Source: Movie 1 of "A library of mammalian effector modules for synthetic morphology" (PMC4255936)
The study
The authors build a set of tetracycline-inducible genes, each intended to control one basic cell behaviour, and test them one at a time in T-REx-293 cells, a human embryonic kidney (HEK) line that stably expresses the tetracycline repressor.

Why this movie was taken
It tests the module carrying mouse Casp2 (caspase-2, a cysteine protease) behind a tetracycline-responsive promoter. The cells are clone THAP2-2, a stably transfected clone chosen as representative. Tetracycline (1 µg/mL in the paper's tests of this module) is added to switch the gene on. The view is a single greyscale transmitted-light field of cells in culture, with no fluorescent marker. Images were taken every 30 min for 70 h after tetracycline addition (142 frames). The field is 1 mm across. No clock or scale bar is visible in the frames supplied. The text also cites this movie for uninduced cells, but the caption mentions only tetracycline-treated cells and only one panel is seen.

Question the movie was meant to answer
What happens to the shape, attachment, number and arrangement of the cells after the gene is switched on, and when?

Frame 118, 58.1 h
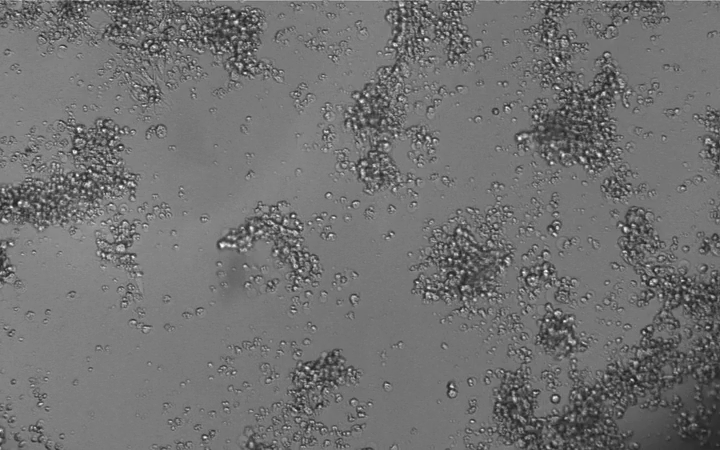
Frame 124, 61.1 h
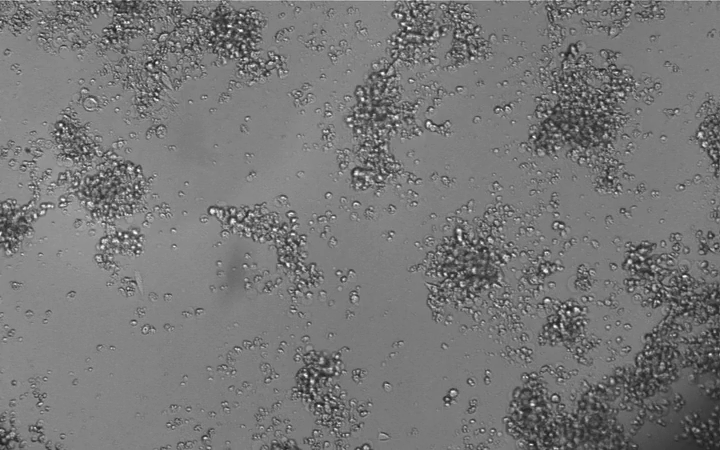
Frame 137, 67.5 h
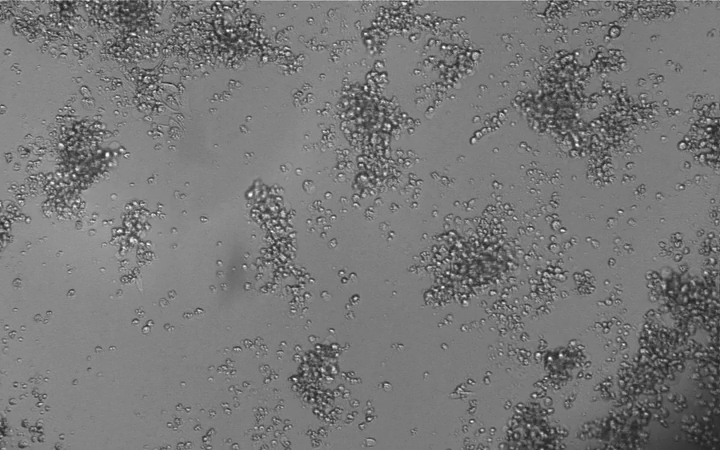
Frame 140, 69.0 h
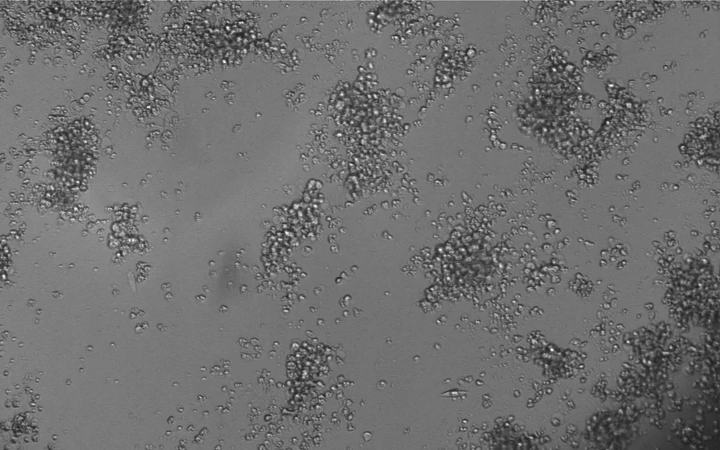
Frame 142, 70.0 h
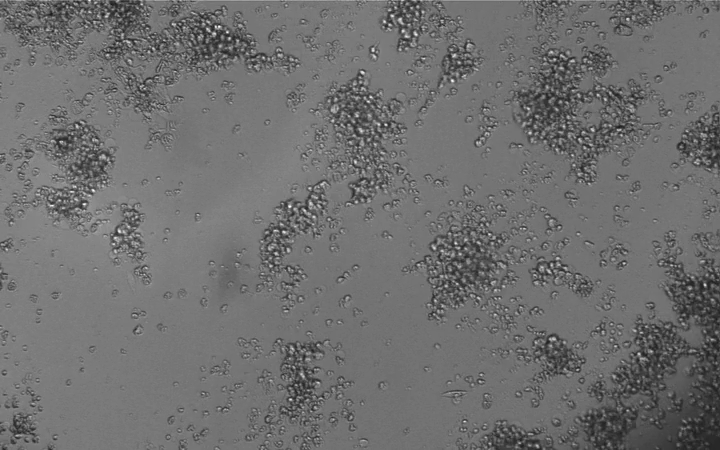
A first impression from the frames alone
A round cell that looks dead re-spreads more than 60 h after induction. Seen: a round cell with a smaller body attached turns in place, flattens from about 63.5 h, extends a thin process and becomes a spindle by 69 h. Re-spreading needs adhesion and actin assembly, so the cell is alive. Inference: it may have low or silenced Casp2, resist it, have recovered after partial execution (anastasis), or be a late post-mitotic cell. Rounded morphology therefore overestimates killing.

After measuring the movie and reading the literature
One cell rounds for 13 hours, then re-spreads
In a culture where a death gene has killed most cells, one tracked cell that was spread at 49 h balled up in place for about 13.5 h and then flattened again, so it was alive although it sat among round dead-looking bodies; eight other round bodies followed did not visibly do this.

Most cells in this movie die, clump and lift off after the caspase-2 gene is switched on. The first reader picked one refractile round cell that seemed to come back. The event is real, but it is one cell: of nine isolated round bodies followed, one re-spread, six stayed round to the end, and two were lost in or under clumps. The tests that would give a cause (viability dye, caspase reporter, DNA label, Casp2 level) cannot be run on this file.

Tracking backwards changes the meaning. Until 49.1 h the same spot held a spindle-shaped, attached cell whose process ran into a neighbouring aggregate. Within one 30 min interval it became a ball with thin retraction-like fibres while the aggregate edge withdrew. It stayed round about 13.5 h, its centre fixed to a few pixels, with a chain of small bodies hopping round it. At 63.5-64.5 h it flattened on the same footprint and became a spindle by 68-70 h. No other cell arrives. The stage jump at frame 140 comes later; in it, loose debris moved while the spindle stayed.

So this cell was alive throughout, a strong inference. 'Looks dead' is doubtful: it is among the largest of about 150 isolated round bodies per frame. Yet two similar large bodies with attached debris did not re-spread by 70 h, so appearance does not predict recovery.

Why it rounded is untested. Loss of adhesion as the aggregate pulled away fits the timing and is known to be reversible, but it leaves the long delay unexplained. A long mitosis with slippage is almost as likely: round bodies in the 12 h wild-type movies lasted at most 2.5 h by a rough tracker, and drug-arrested mitoses last this long. Anastasis is possible, but nothing shows that executioner caspases were active. Low Casp2 would explain survival, not rounding.

The broader claim, that rounded morphology overestimates killing, is not supported beyond this cell. The paper scored attached cells or their area; that score would miss this cell for half a day.

The passages read and Figures 1-3 show no survivors or re-spreading for this module. Survival of direct caspase activation (PMC9942801) and recovery from rounding (PMC12877012) are published. What is left as new is a single filmed example in a caspase-2 clone.

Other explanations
1) Prolonged mitosis with slippage or failed division, about 35%. For: rounding within 30 min, retraction-like fibres, fixed centre, large smooth body (top few of about 150), a lobed stage at 128-129. Against: no DNA label, no clear daughter pair; the lobes may be the attached bodies. Drug-arrested mitoses elsewhere average 12.4-30.4 h in four lines, but no antimitotic was added here.
2) Anastasis, recovery after caspase execution, about 15%. For: inducible caspase; the attached bodies might be its own blebs. Against: no marker, little or no shrinkage seen, and tetracycline is not known to have been removed.
3) Normal late post-mitotic cell, under 5%: round too long.
4) Another cell arriving, or an always-flat cell uncovered, about 3%: against, frame-by-frame tracking and clear background round the body.
5) Refocus or stage artefact, about 1%: against, flattening precedes the jump at 140 and neighbours are unchanged.

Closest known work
Nearest, opened (passages): PMC9942801, inducible caspase-3 in HeLa; cells survive direct caspase activation, some divide, with transient shrinkage around mitosis. Same: inducible caspase, filmed survivors. Differs: caspase-3, reporter, tuned dose, no 13.5 h rounding in the passages read.
Opened (passages): PMC12877012, a rounded, blebbing photoreceptor-line cell recovers after stress is removed, with apoptosis markers. Differs: stress withdrawn, other line.
Opened (passages): PMC10165398, interphase rounding on adhesion loss and viable re-spreading; enzyme-induced HeLa, minutes.
Opened (passages): PMC3006339, long drug-induced mitotic arrest and slippage.
Opened (passages): PMC5655817, anastasis review.
Abstract only: PMC4461398, fractional killing by a caspase threshold.
Left as new: only that one cell in a Casp2-induced HEK culture was filmed doing this, inducer not known to be removed. My searches found no paper on that exact case.

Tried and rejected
Texture segmentation merged the target with a neighbour in several frames and lost it at 109-113 and 135-136; replaced by template fit and kymograph. My first size comparison mixed two measures; redone with one. Some tiles failed in local registration at frame 140, so the common 7 px shift was used. Of 88 late round tracks of 12 frames or more, many lie in moving clumps and are not reliable single cells, so no re-spreading rate is given. I looked for a division at 128-131 and could not decide.

